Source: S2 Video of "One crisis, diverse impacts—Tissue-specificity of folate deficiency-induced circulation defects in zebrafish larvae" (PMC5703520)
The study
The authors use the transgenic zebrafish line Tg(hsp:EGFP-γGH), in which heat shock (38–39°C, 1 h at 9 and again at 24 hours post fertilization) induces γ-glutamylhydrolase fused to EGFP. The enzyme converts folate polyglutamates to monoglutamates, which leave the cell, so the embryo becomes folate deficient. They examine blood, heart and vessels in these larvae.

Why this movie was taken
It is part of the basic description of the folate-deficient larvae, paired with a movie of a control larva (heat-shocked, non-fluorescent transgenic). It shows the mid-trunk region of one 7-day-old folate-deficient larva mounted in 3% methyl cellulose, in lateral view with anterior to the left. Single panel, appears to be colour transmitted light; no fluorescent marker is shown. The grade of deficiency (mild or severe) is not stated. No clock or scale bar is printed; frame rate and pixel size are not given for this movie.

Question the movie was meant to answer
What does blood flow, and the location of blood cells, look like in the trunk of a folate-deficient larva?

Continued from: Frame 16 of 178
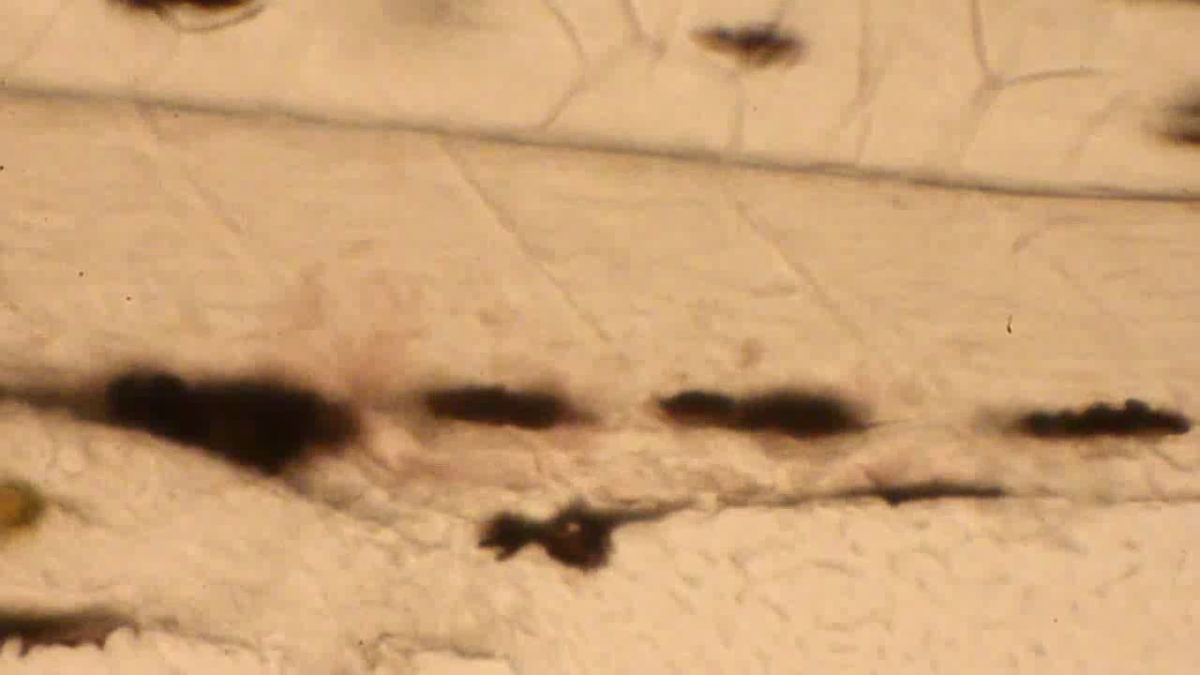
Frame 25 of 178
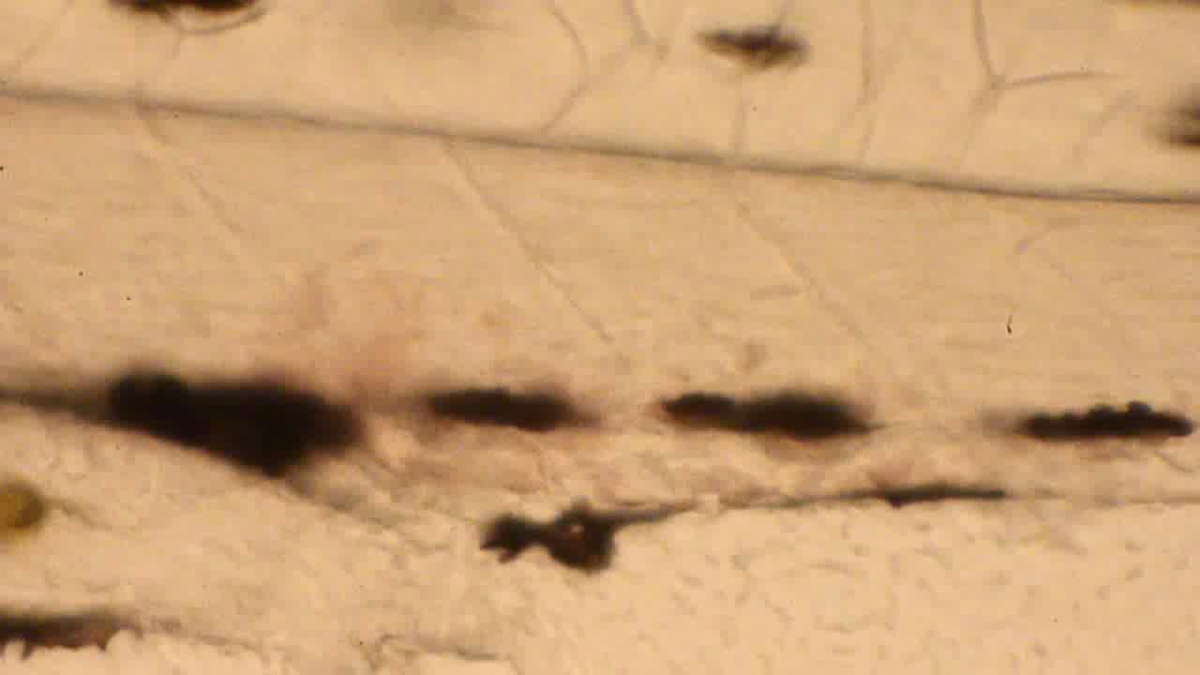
Red cells now show the whole trunk circuit. One cell runs about six cell lengths tailward along the dorsal aorta over these nine frames, and another leaves the aorta and begins to climb a segmental vessel past the notochord, as in a segmental artery. In the axial vein, two cells pass headward above the large anterior melanophore, at roughly a third of the aortic speed. One body just behind them, near the base of the reddish tint, only creeps, so part of the venous return is very slow. The tint itself neither pulses nor drifts.

The trunk makes a fourth, smaller dorsal-forward swing around frame 23, then settles ventrally and tailward. The spacing of six to seven frames holds while the swings shrink, as when a body rings down after a disturbance. The control movie also opens with fading swings, so mount or stage motion is a better explanation than this larva's heart.

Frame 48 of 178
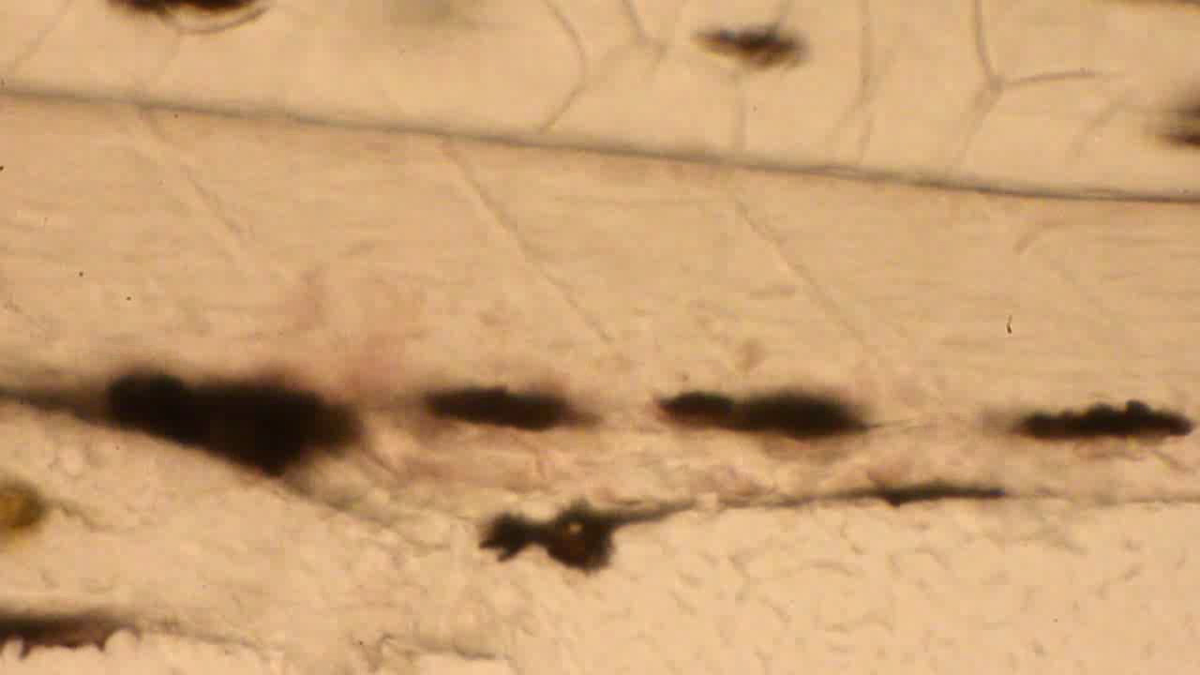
The dorsal aorta now carries a loose train of red cells. One travels about thirteen cell lengths tailward beneath the notochord over these 23 frames, roughly half a cell length per frame, with others spaced behind it. Red cells also come down two segmental vessels toward the stripe, which marks these as segmental veins. In the axial vein, a cell moves headward above the anterior melanophore, while the body near the base of the reddish tint advances by less than half a cell length.

This is perfused but thinly filled circulation. In the control, filmed on the same setup, red cells pack the vein and run several times faster through aorta and vein, if both movies share a frame rate. Low red cell number and weak pumping could each contribute here.

The reddish tint keeps its irregular, wispy outline while cells pass beside it. The trunk is almost still, with no repeating swing, so body motion does not create this traffic.

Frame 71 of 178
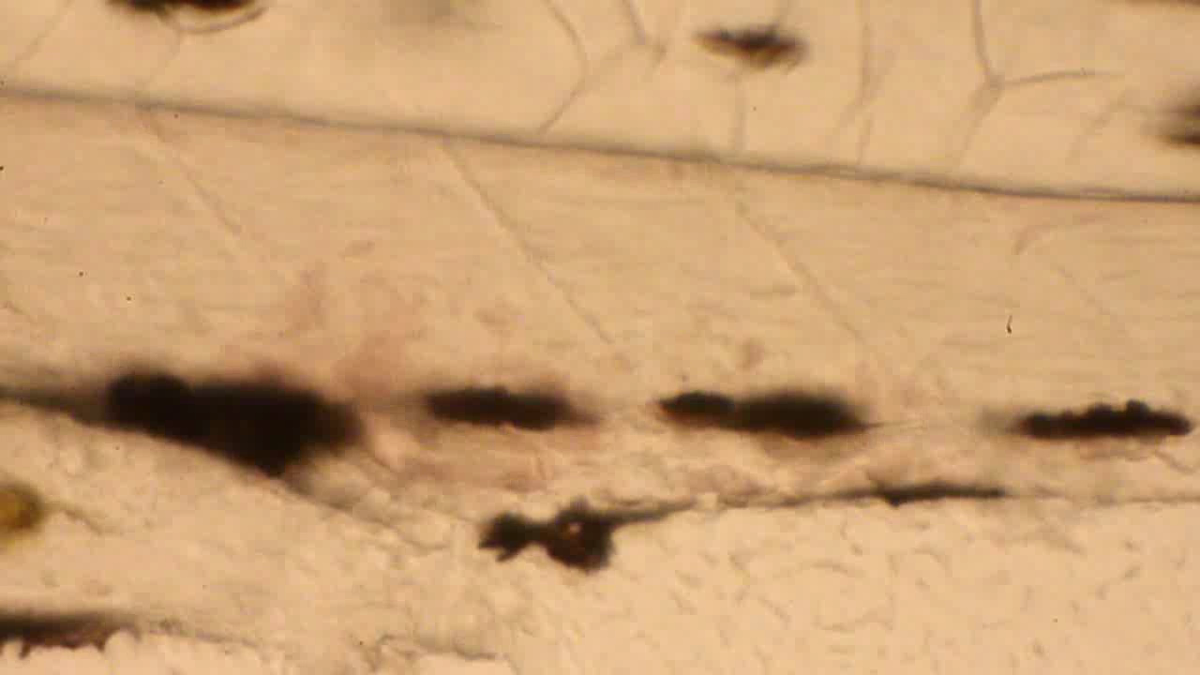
Red cells keep arriving in the dorsal aorta, with about half a dozen in view at once, all heading tailward. Their speed rises near the start of this stretch and falls toward its end, in the anterior and posterior aorta alike. A weak heartbeat would send such a change along the whole vessel, although one rise and fall does not prove a pulse.

In two segmental veins, cells that passed the notochord quickly slow as they near the axial vein, and creep over the last part of the path. The vein's own cells move headward above the anterior melanophore, and the body that had been creeping near the tint begins to speed up. Slow drainage at these junctions fits low pressure in the circuit or resistance in the veins.

The reddish tint, probably hemoglobin, keeps its two wisps in the ventral muscle region. The trunk barely moves, so these opposed streams are clearly blood.

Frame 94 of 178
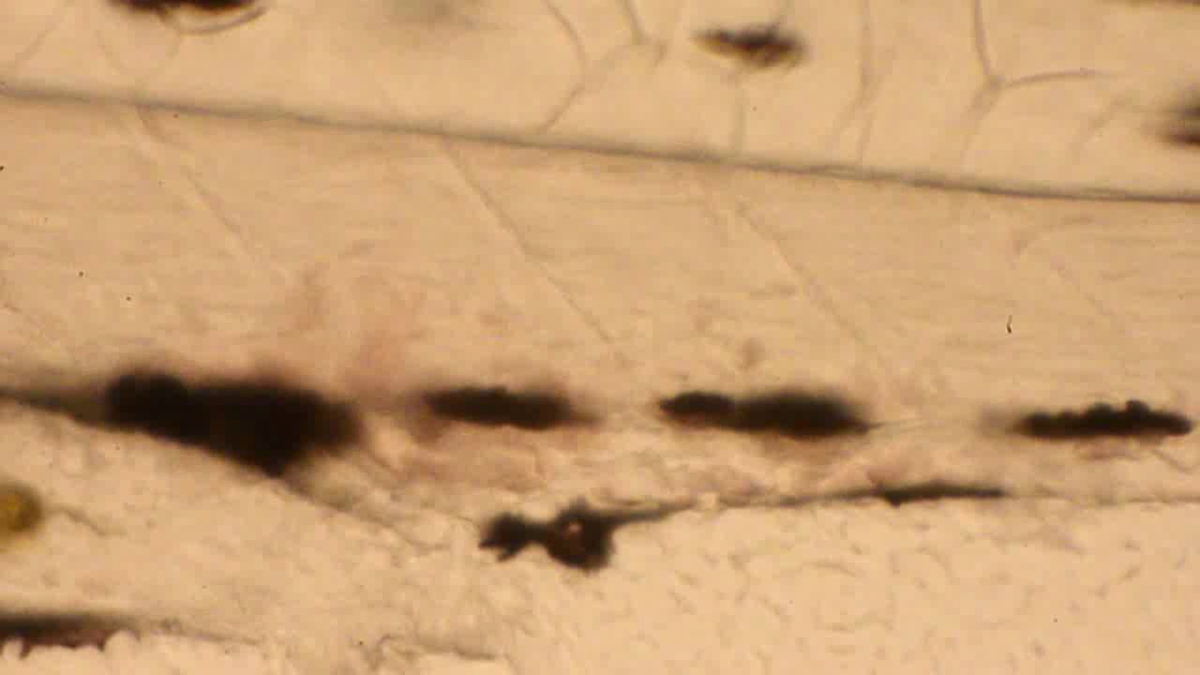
The circuit goes on delivering red cells in each direction. The train in the dorsal aorta runs tailward beneath the notochord. One cell turns from it into the segmental artery and climbs past the notochord, with another entering at the end. More cells descend a segmental vein toward the stripe, following each other more closely than before. So blood reaches the segmental vessels as well as the main axis.

The body that had crept near the base of the reddish tint now moves headward above the anterior melanophore at a pace close to that of other vein cells. It had been delayed rather than permanently stuck. Farther back, a larger dark clump, probably several red cells together, inches headward along the lower edge of a middle stripe melanophore.

The tint's two wisps do not lengthen, drain or shift while this traffic passes. They may be leaked blood, blood outside the active channel or out-of-focus tissue. The trunk hardly moves.

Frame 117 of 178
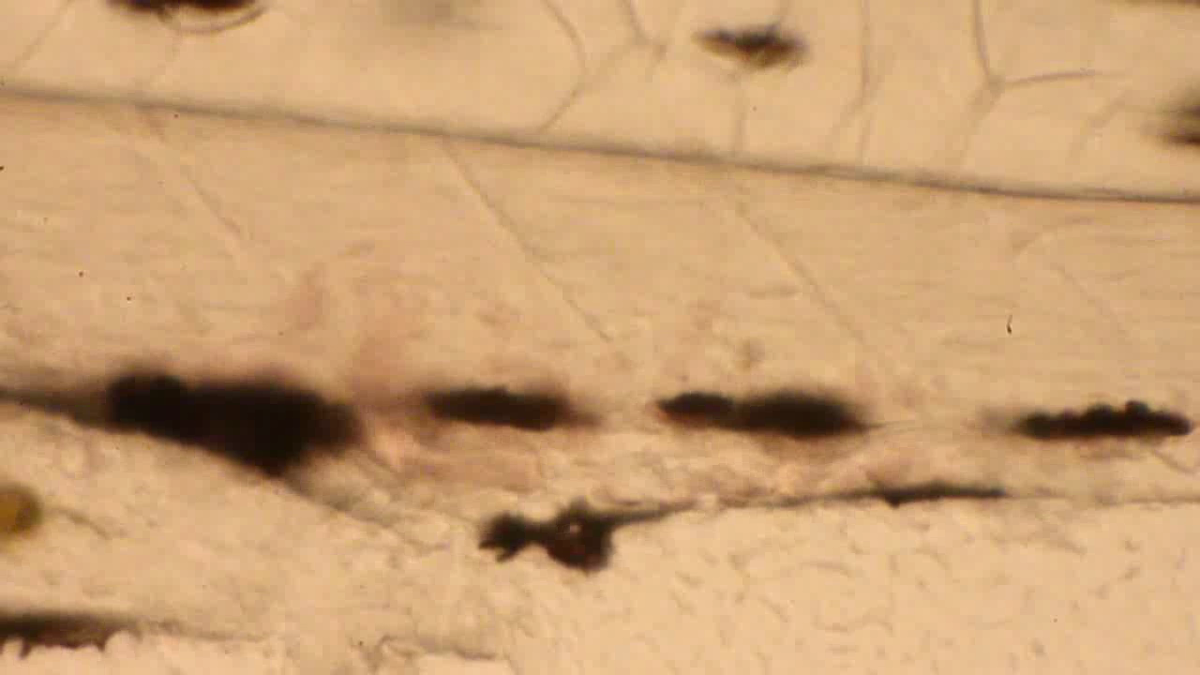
The dorsal aorta's traffic thins and then picks up again as a new group of red cells enters behind a gap. Such clusters and gaps suggest that a small, unevenly mixed pool of cells is circulating.

Red cells begin to gather at the ventral end of one segmental vein. Cells still come down past the notochord, but they slow to a crawl before the junction with the axial vein, so arrivals exceed departures. In a second segmental vein another cell slows in the same way.

Along the axial vein, the once-delayed body runs headward and leaves this stretch. An emptier length follows it, and the slow clump emerges behind the anterior melanophore. Changes in the dark patches here are therefore red cells arriving and leaving. The reddish wisps above the stripe remain fixed, so they do not belong to this moving stream. The trunk gives a few tiny jerks around frames 111–113 and stays otherwise still.

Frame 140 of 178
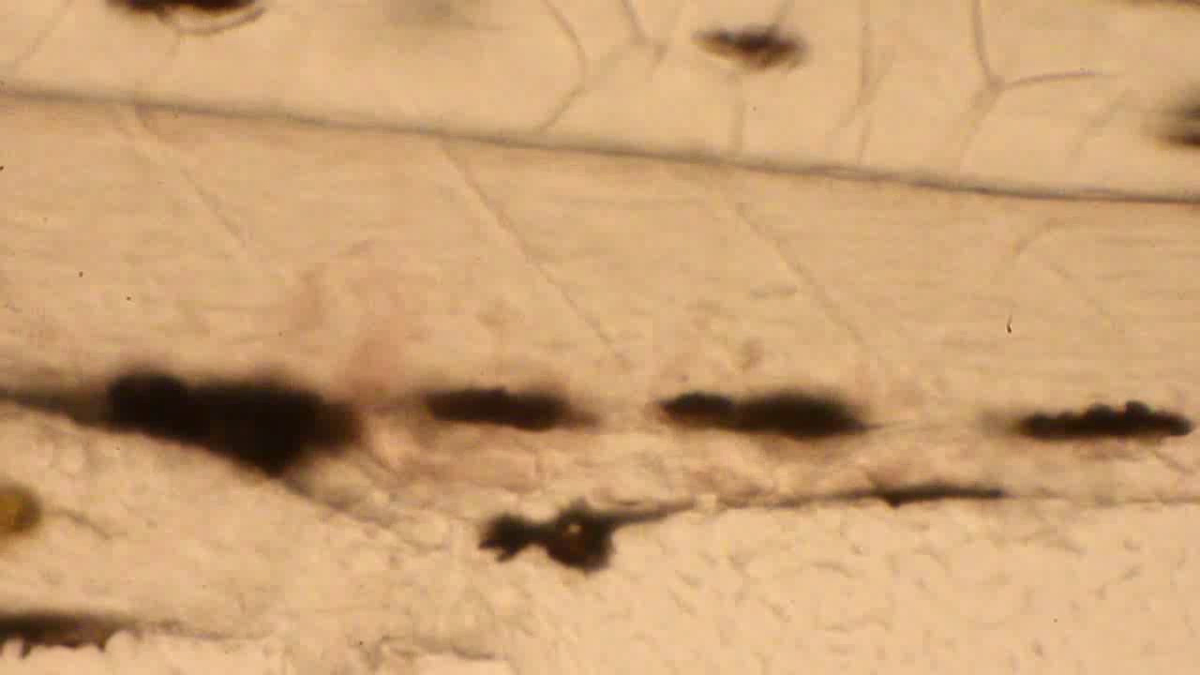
A denser group of red cells now passes tailward through the dorsal aorta, and the segmental vein continues to back up: cells descend past the notochord, slow, and join the queue at its ventral end. The queue inches toward the axial vein rather than halting, so the junction is open but drains slowly.

The axial vein carries its cells unevenly. A group ahead runs headward above the anterior melanophore, while the clump behind it creeps, and another large clump farther back advances along the ventral stripe by about two cell lengths over these 23 frames. Red cells moving in clumps with long gaps fit a slow, sparsely filled vein.

Not all of the colour need be blood. Blurred melanophore edges have a similar brown fringe, and the pinker wisps in the ventral muscle region do not move with the cells beside them. They could still be leaked or stalled blood, but no vessel wall shows which. A brief jerk of the trunk around frames 121–122 does not reverse the flow.

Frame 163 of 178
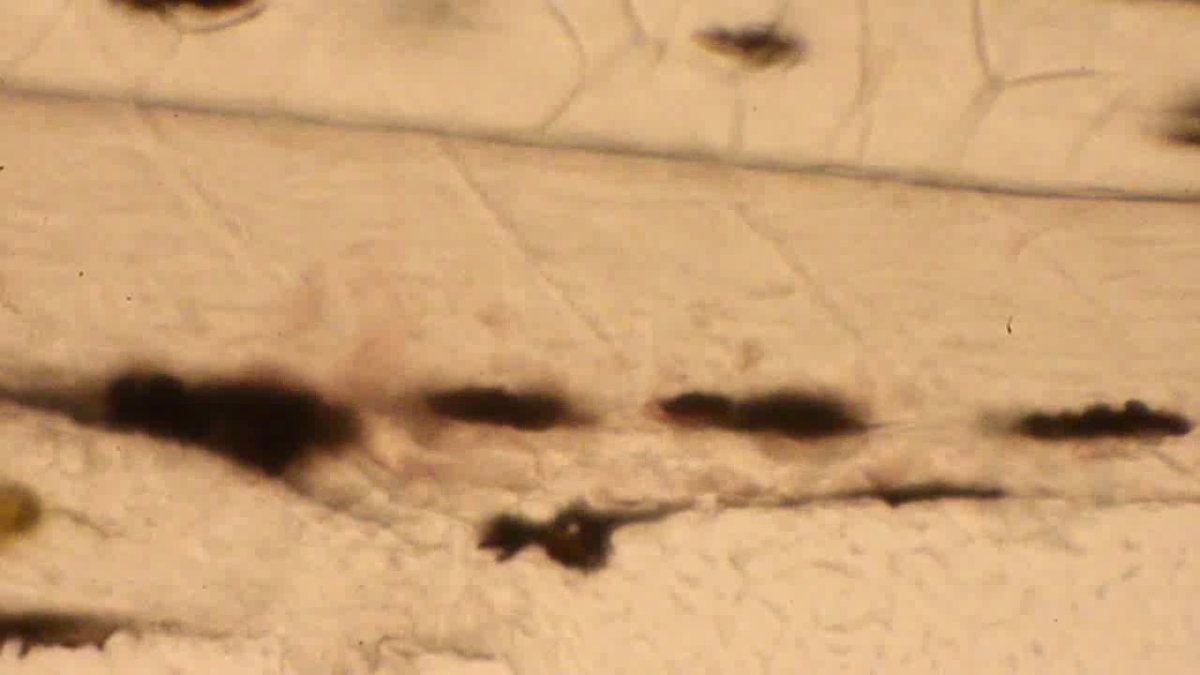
Aortic flow is among the fastest of the movie here: closely spaced red cells run tailward at up to about a cell length per frame before slowing again. The rises and falls occur along the whole visible aorta and recur roughly every 20 frames, which fits a pulse from a beating heart, although compression noise makes the period uncertain. A cell also climbs the segmental artery, so side branches are still being fed.

The segmental vein keeps its queue of red cells at the junction, moving only slightly toward the axial vein as new cells join from above. In the axial vein, one group leaves this stretch headward and the clump behind it speeds up as it passes dorsal to the anterior melanophore. The rear clump keeps its slow pace.

The pinker wisps, probably hemoglobin, keep their shape and density and are neither filled nor washed out by the passing blood. The trunk shows only tiny, irregular jerks.

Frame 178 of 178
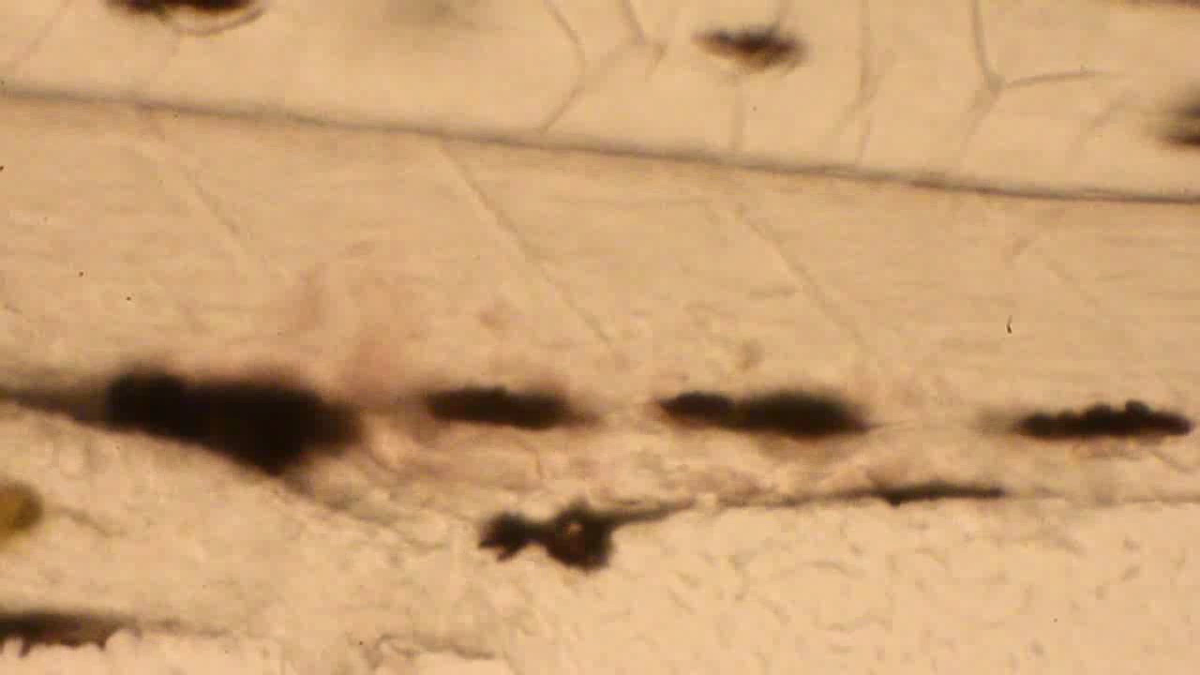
The larva ends the movie with blood still circulating. Red cells run tailward in the dorsal aorta, the queue at the ventral end of a segmental vein creeps toward the axial vein, and the two venous clumps continue headward. The pinker wisps beside the anterior stripe melanophores are unchanged, and only tiny jerks move the trunk.

Over the whole movie, separate red cells travelled the expected loop: tailward in the aorta, dorsally in a segmental artery, ventrally in segmental veins and headward in the axial vein. These cells stayed on vessel paths. Compared with the control movie they were fewer, and moved about five times more slowly in the aorta and at least as much more slowly in the vein, if frame rates match. Folate shortage could lead here through scarce red cells, a weak pump or venous resistance. The fixed tint may be leaked or stalled blood, but with no vessel wall or tracer this is unproven. Views of the heart and labelled vessels would help separate these causes.

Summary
In a healthy larva, the heart drives red cells tailward through the dorsal aorta, into segmental vessels and back through the posterior cardinal vein. Dividing blood progenitors need folate to make DNA, and the heart and vessels may depend on it too. No clock is printed, so times are frame numbers.

This larva's blood circulates, but thinly and slowly. Separate red cells run tailward beneath the notochord at about half a cell length per frame, with only about half a dozen in view at once. Some climb a segmental artery, others descend segmental veins, and cells and clumps return headward along the ventral stripe several times more slowly. Aortic speed rises and falls, roughly every 20 frames for part of the movie, which may be a weak pulse. From about frame 105, red cells queue at the ventral end of one segmental vein. A diffuse reddish tint with two wisps beside the anterior stripe melanophores stays fixed. The body swings fade by about frame 25; tiny jerks return after frame 110. Notochord, myosepta and melanophores look intact.

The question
The movie largely answers it. Blood flows in the expected directions, and the moving cells stay on vessel paths: dorsal aorta, segmental vessels and axial vein (clearest in frames 37–178). In the control movie, red cells pack the vein and move about five times faster in the aorta and at least that much faster in the vein, assuming the same frame rate and magnification. Flow in this folate-deficient larva is therefore sparse and slow, with red cells lingering near venous junctions, but not stopped.

The fixed tint may be blood outside the active stream, leaked or stalled, yet no vessel wall shows which. One larva of each kind cannot establish how general this is, or how the grade of deficiency matters.

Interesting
1. The cells are both few and slow. Scarcity alone need not slow them: in an anemic zebrafish mutant, red cells moved faster than in siblings at day 5 (PMC2719798). A weak pump or added vascular resistance probably contributes here; confidence is moderate. Measuring heart stroke volume and rate with aortic speed in the same larvae, with and without folate rescue, would test this.

2. Red cells descend a segmental vein freely past the notochord, then queue before the axial vein (frames 105–178). Slow venous outflow, a narrow junction or sticky cells could cause it; the queue is clear, its cause a guess. Labelling red cells and endothelium together (gata1:DsRed with kdrl:GFP) would show the junction's width.

3. The reddish wisps do not change while cells pass beside them, and the control shows no similar patch. Leakage is possible, with low confidence. A vascular dextran would show whether they lie outside the vessels.

4. The early body swings repeat every six to seven frames and shrink, and the control also opens with fading swings. Mount or stage motion is likelier than the heart; filming heart and trunk together at a known frame rate would decide.

